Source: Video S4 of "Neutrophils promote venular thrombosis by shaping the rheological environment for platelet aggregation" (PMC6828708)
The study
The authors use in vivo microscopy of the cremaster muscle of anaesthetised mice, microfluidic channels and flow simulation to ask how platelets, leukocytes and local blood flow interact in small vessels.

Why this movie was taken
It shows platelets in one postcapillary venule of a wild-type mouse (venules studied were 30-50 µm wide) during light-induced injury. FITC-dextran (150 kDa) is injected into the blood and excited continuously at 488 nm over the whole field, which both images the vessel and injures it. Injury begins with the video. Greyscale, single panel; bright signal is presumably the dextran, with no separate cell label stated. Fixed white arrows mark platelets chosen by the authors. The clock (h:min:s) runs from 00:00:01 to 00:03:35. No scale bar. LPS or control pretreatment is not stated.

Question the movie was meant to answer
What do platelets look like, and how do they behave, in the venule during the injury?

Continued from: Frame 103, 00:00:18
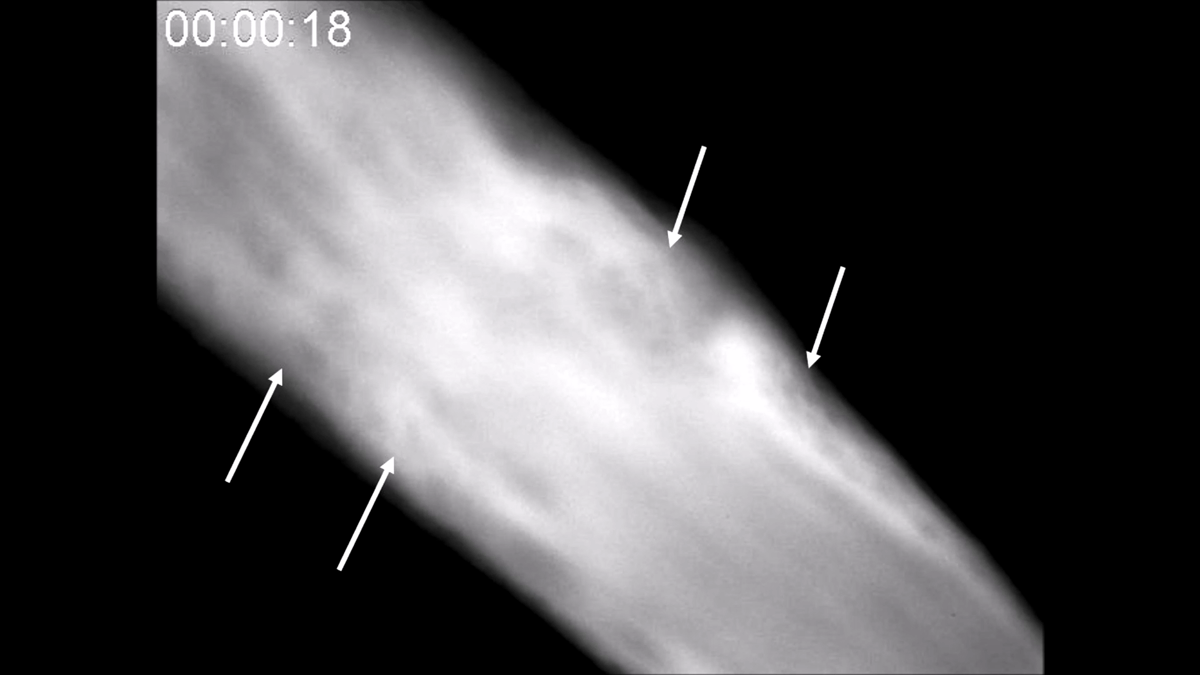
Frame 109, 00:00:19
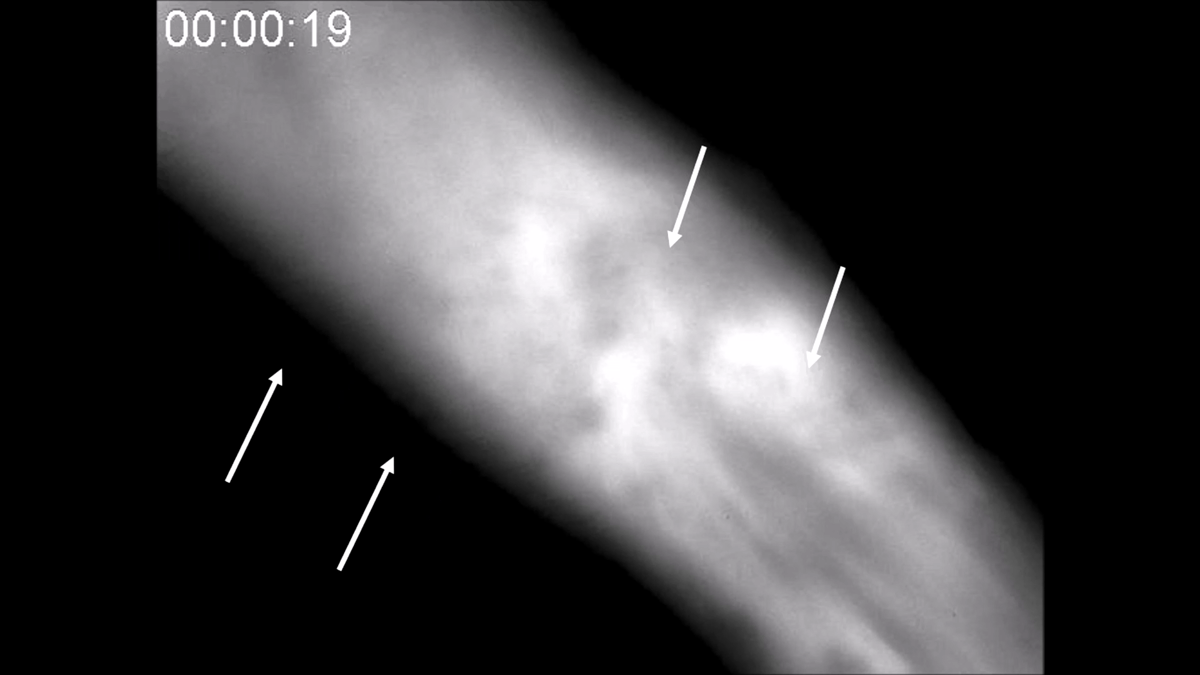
A group of cells across much of the venule comes back into view as the vessel is carried sideways again with the surrounding muscle, by roughly a fifth of its width, as at six seconds. The same broad arrangement of irregular dark bodies and bright plasma gaps was visible at six seconds, so these are probably cells that stayed attached to the near or far wall, seen because another depth is in focus. That weakens passing red-cell groups as the explanation and argues against new recruitment.

A cremaster twitch or breathing could move the vessel, or a stage or focus adjustment. The tube looks about an eighth narrower while displaced. Because the narrowing was the same at six seconds and had gone by seven, a different optical level through the tube explains it better than constriction. The opposite-wall arrows now point outside the vessel, so their missing platelets cannot be read as detachment.

A bright plasma pocket still lies near the second upper-wall arrow but sits deeper from the wall, so it may not be the same one. Dim red-cell streaks run on beyond it, suggesting that flow continues. The thin plasma tail is not recognisable, leaving its persistence untested.

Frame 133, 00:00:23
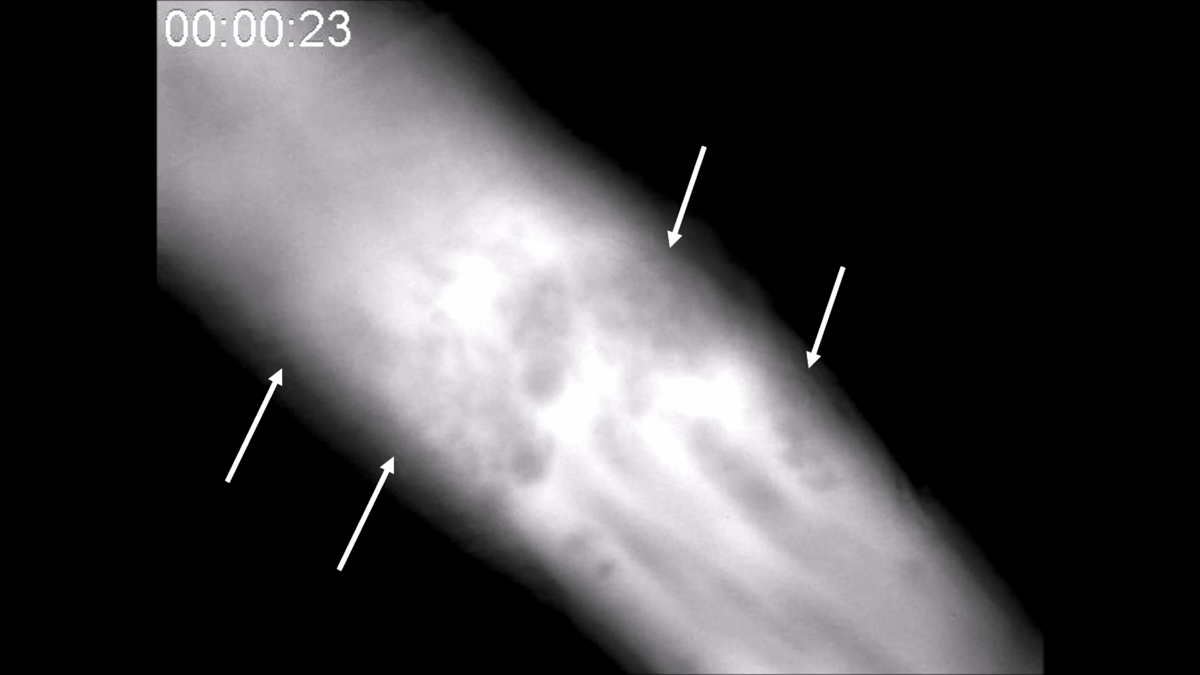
A group of cells is probably attached across much of the venule's near or far wall, and blood is flowing around it. The larger dark bodies in mid-lumen and near the opposite wall keep their arrangement from twenty to twenty-three seconds, while red-cell streaks beyond them are replaced each second. Because the same arrangement was present more faintly at six and nineteen seconds and moved with the vessel, passing red-cell groups are unlikely.

Many small bodies upstream of them are platelet-sized if the venule is 30-50 µm wide. The larger ones span roughly a tenth of the venule's width, about 3-5 µm, which is more than a single platelet, so small platelet aggregates or leukocytes fit better. The vessel is already back in place at twenty seconds, yet this depth stays in focus for four seconds. The clearer view therefore comes from the focal level and does not show recruitment.

Bright plasma fills gaps just downstream of these bodies, and the pool toward the second upper-wall arrow keeps changing shape, suggesting intermittent washing by red cells. Past that arrow, a small cluster also holds at the wall. Flow continues.

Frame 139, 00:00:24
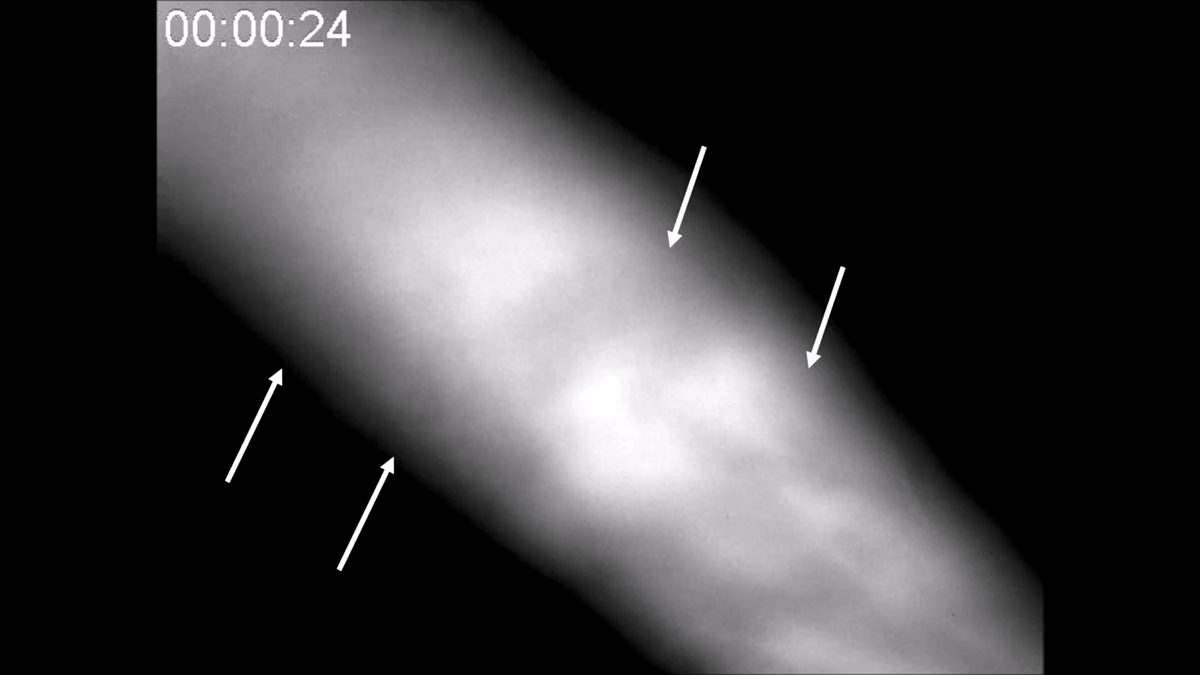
The attached cells are probably still in place, but the muscle has again carried the venule sideways, by a little under a tenth of its width and so less than at nineteen seconds. Fine detail blurs across the whole vessel at once, so loss of focus explains the vanished platelet-sized bodies better than mass detachment. A dim band still crosses the lumen where the larger bodies lay, with bright plasma on both sides, as expected if the group remains there out of focus.

The shifts are not haphazard. Together with slight ones at ten and fourteen seconds, those at six, nineteen and twenty-four fit a beat every four to five seconds. A regular beat suggests breathing more than sporadic muscle twitches; sampled once a second, a faster breathing rhythm would be caught only now and then and could look this slow.

Just downstream of the dim band, plasma forms a broad pool, separated by a dim strand from the pocket near the second upper-wall arrow. Shelter behind the cells could maintain both, but blur exaggerates their size. Farther on, the long red-cell streaks have given way to mottled patches, so blood is still moving. No constriction or occlusion is evident.

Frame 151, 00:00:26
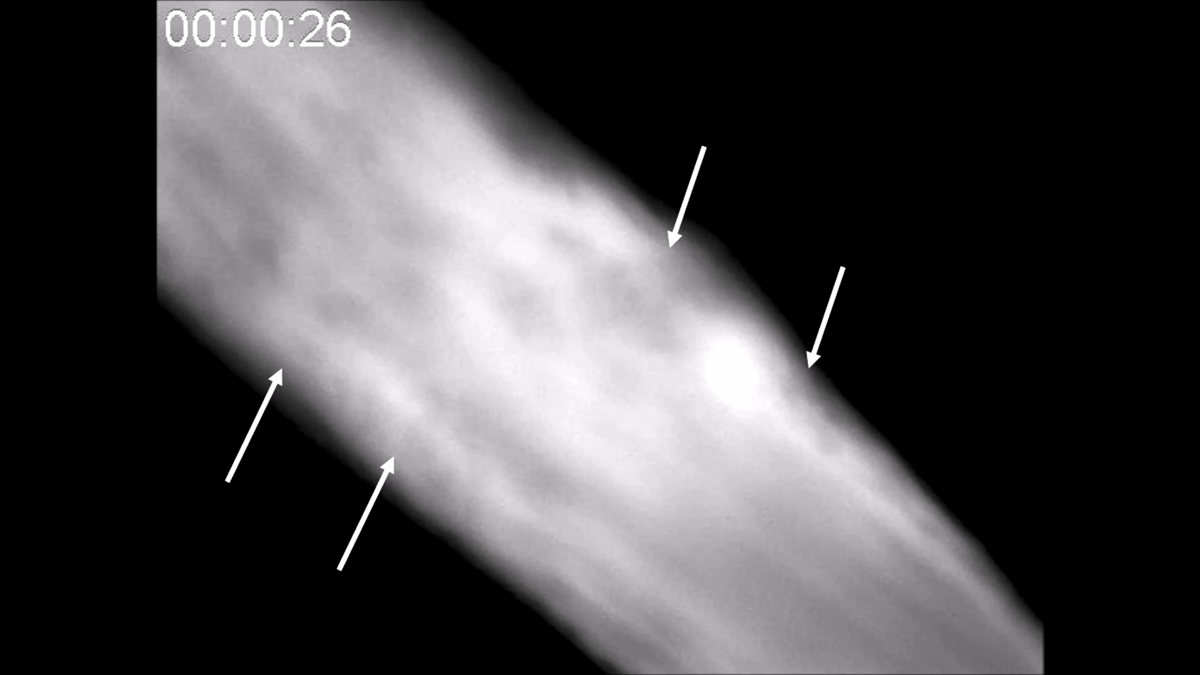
The attached cells stayed in the venule through the jolt. When the muscle settled at twenty-five seconds, platelet-sized bodies reappeared past the second upper-wall arrow and in a cluster just beyond the downstream arrow on the opposite wall. This supports defocus over mass detachment at twenty-four seconds. The cluster's separate bodies are about a twentieth of the venule's width, or roughly 2 µm in a 30-50 µm vessel, which fits single platelets in a loose aggregate. The authors' caption says the arrows mark discoid platelets, the shape of a platelet that has not fully activated.

The small body just upstream of the patch under the first upper-wall arrow is now sharp and proves to be elongated, about twice as long as it is wide. A disc seen nearly edge-on would look like this, but at a tenth of the venule's width or slightly more it is long for one mouse platelet, so two platelets or another cell are possible. By twenty-six seconds all this detail has softened, so I would not read that as loss.

Behind the upper-wall patch, sheltered plasma has condensed from a broad, irregular band into a compact oval pocket, from which a thin bright layer again trails along the wall past the second arrow. This tail, which I called possibly transient at eighteen seconds, therefore recurs. Fresh axial streaks show that blood still flows, without occlusion.

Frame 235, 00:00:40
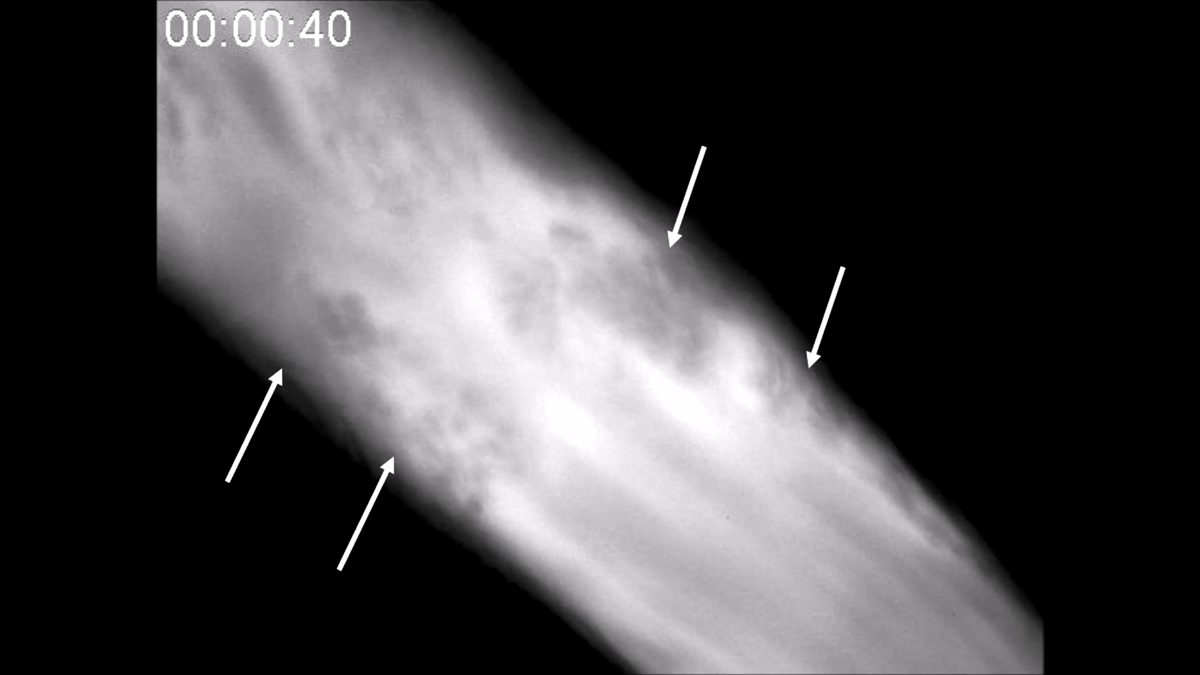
Attached cells still hold at the venule wall, and growth since the start cannot yet be shown. The small elongated body and mottled patch near the first upper-wall arrow keep their places, despite fading almost completely at thirty-six seconds, when fine detail blurred across the vessel. By forty seconds the patch reaches farther toward the second arrow, its ragged edge cutting into the sheltered plasma. Added platelets could do this, but sharper focus may be revealing cells already there.

When the vessel was carried sideways at twenty-eight seconds, the broad cell mass at the other depth reappeared in much the arrangement seen at six and nineteen seconds, now with a large plasma pool just past it. The cells have therefore stayed, while the pool around them varies.

Beyond the downstream arrow on the opposite wall, platelet-sized bodies form a textured cluster in the region seen at twenty-five seconds, fitting a loose platelet aggregate. Plasma just past it is conspicuous at thirty-eight and forty seconds, suggesting that it turns red cells aside. Similar brightness was already there at three seconds, so this wake does not mean a larger group. The compact oval pocket from twenty-six seconds, still evident at thirty-eight, is now irregular, as intermittent red-cell washing would produce. Axial streaks keep changing, so blood still flows, without occlusion.

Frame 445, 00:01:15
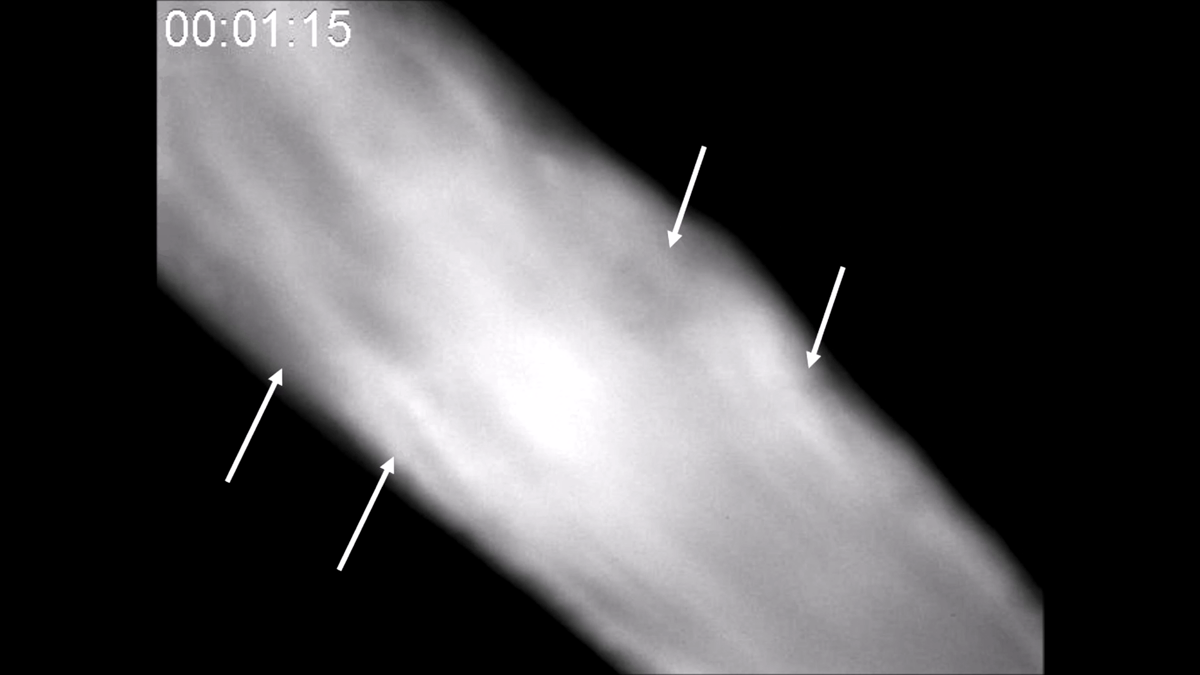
The cell mass across the venule has held its arrangement for over half a minute of continued injury. From forty-five to about sixty-two seconds the other depth is in focus almost continuously, and the larger rounded bodies, the finely textured cells upstream of them and the plasma gaps between match the view of twenty to twenty-three seconds closely. Red-cell streaks just beyond them are replaced each second. These bodies must therefore be attached, and no sweeping growth or loss has occurred among them. Over the same period the whole vessel drifts sideways by up to about a tenth of its width and then slowly returns, which fits tissue drift. The apparent narrowing meanwhile recovers when the focus changes, so it is probably not constriction.

At sixty-five and sixty-six seconds the upper-wall patch and the opposite-wall cluster come back sharply in their old places. The patch again reaches most of the way to the second arrow, much as at forty seconds.

By seventy-five seconds platelet-sized detail has faded across the whole venule, so defocus explains the missing cluster better than detachment. A dim, smooth patch remains beneath the first upper-wall arrow, with sheltered plasma toward the second, and axial streaks still change. The upper wall bows outward between its two arrows, which tissue tilt or a different optical level explains better than injury-driven dilation. Over a minute of illumination has produced no visible occlusion.

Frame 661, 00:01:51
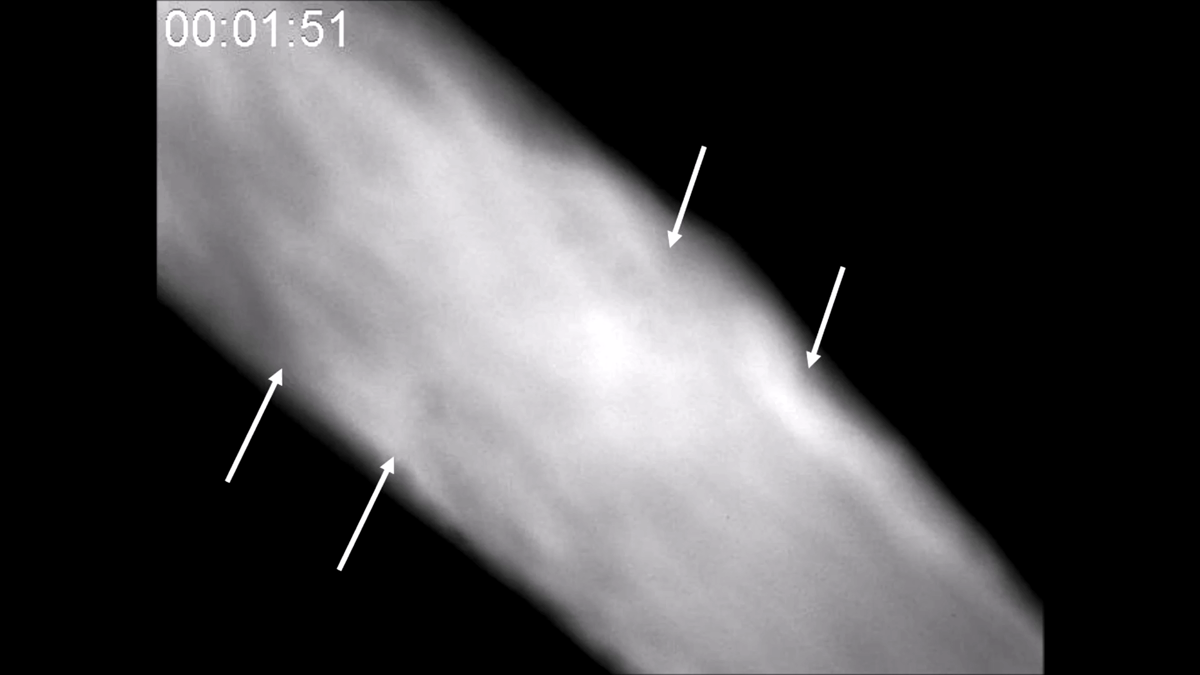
The venule's attached cells have survived the blurred period, and platelets are probably the main component of the upper-wall group. Detail sharpened at 87, 90, 92 and 107 seconds. Each time, dark, granular texture filled a ragged mass from the first upper-wall arrow most of the way to the second, and at 107 seconds more lay along the wall beyond. A textured group also returned beside the downstream arrow on the opposite wall. At 107 seconds the upper-wall mass reaches about a quarter of the way into the lumen, no farther than at 40 or 66 seconds, so the wider extent I noticed at 40 seconds has not continued as growth.

The regular sideways shifts go on. At 80, 93 and 102 seconds they again bring another depth into view, and at 102 seconds the mottled mass and its plasma pool are recognisable.

At 107 seconds bright plasma lay just downstream of both wall groups, as expected if each deflects red cells. By 111 seconds the opposite-wall pool had given way to dim streaks, probably red cells washing through, while plasma still trailed past the second upper-wall arrow. The outward bow of that wall persists, more mildly. Flow continues, without occlusion.

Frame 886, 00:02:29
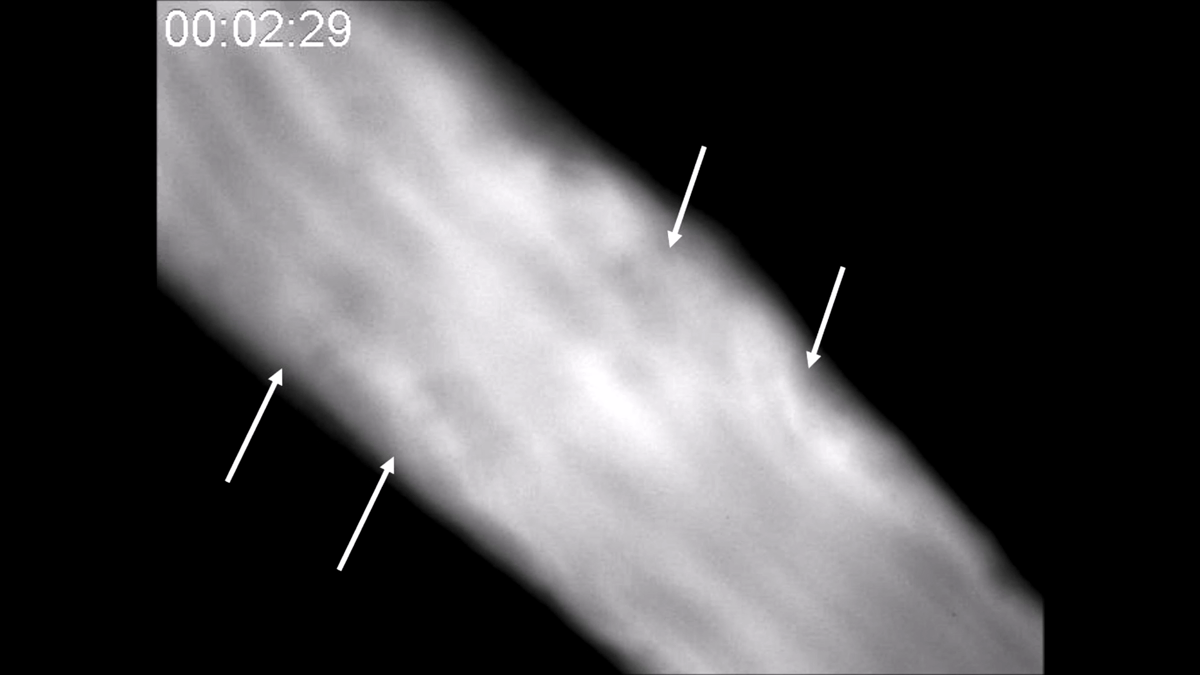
Cells remain held along both walls and across the other depth of the venule after nearly two and a half minutes of light, and blood still passes between them without any obvious slide into occlusion. At 115, 119 and 141 seconds the breathing-like shifts again exposed the broad mottled mass in its earlier arrangement, with plasma on its downstream side. This points to the same attached cells instead of newly gathered ones.

Under the first upper-wall arrow the dim, mottled group is still there, and at 133 seconds, its clearest view, it reached about as far into the lumen as at 107. The small notch just upstream of it has sharpened again, fitting the tethered body followed since the first seconds. Bright plasma keeps to the stretch around the second arrow and to a mid-lumen pool near where it lay at 111 seconds. The pool widened and shrank several times, being broad at 140 seconds and small at 142 and 149, so attached cells probably divert red cells without excluding them.

Inward from the downstream opposite-wall arrow, a rounded, ring-like body appeared at 147 seconds, then became a mottled, elongated patch as focus changed. About an eighth of the venule's width, it is too large for one resting platelet; a small aggregate or a leukocyte fits better, so this group may be mixed.

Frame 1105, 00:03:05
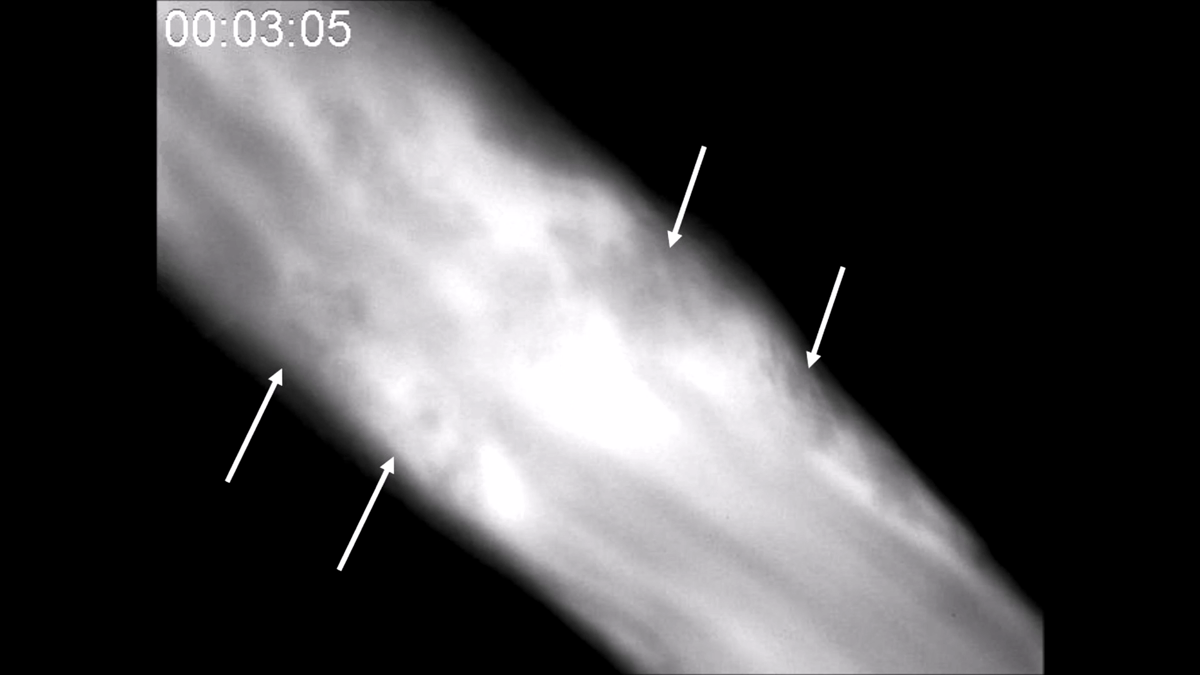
The attached cells shelter a broad plasma pool from red cells again, although blood still streams past. The mid-lumen pool, modest at 149 seconds, swelled at 151 and 177, shrank between, then expanded within about a second at 183. It stayed as the muscle carried the vessel sideways at 184 and back by 185. Moving with the tissue marks it as held behind attached cells, not a passing gap. At 183 seconds it is the broadest so far, but only slightly broader than at 37, 44 or 140 seconds. Such repeated, abrupt swings fit switches in red-cell routing or number better than platelets suddenly joining the group.

At 180 seconds a sideways shift once more exposed the mottled cell mass at the other depth, in its earlier arrangement, so the cells behind the pool have not obviously changed.

Beyond the downstream opposite-wall arrow, a compact plasma pocket now lies just past a group with small, platelet-sized bodies, restoring the wake lost at 111 seconds. The larger ring-like body is no longer distinct, so a leukocyte there remains unproven. Past the second upper-wall arrow, mottled cells line the wall beside a thin plasma layer; this may be growth or sharper focus. Long axial streaks continue downstream, without visible occlusion.

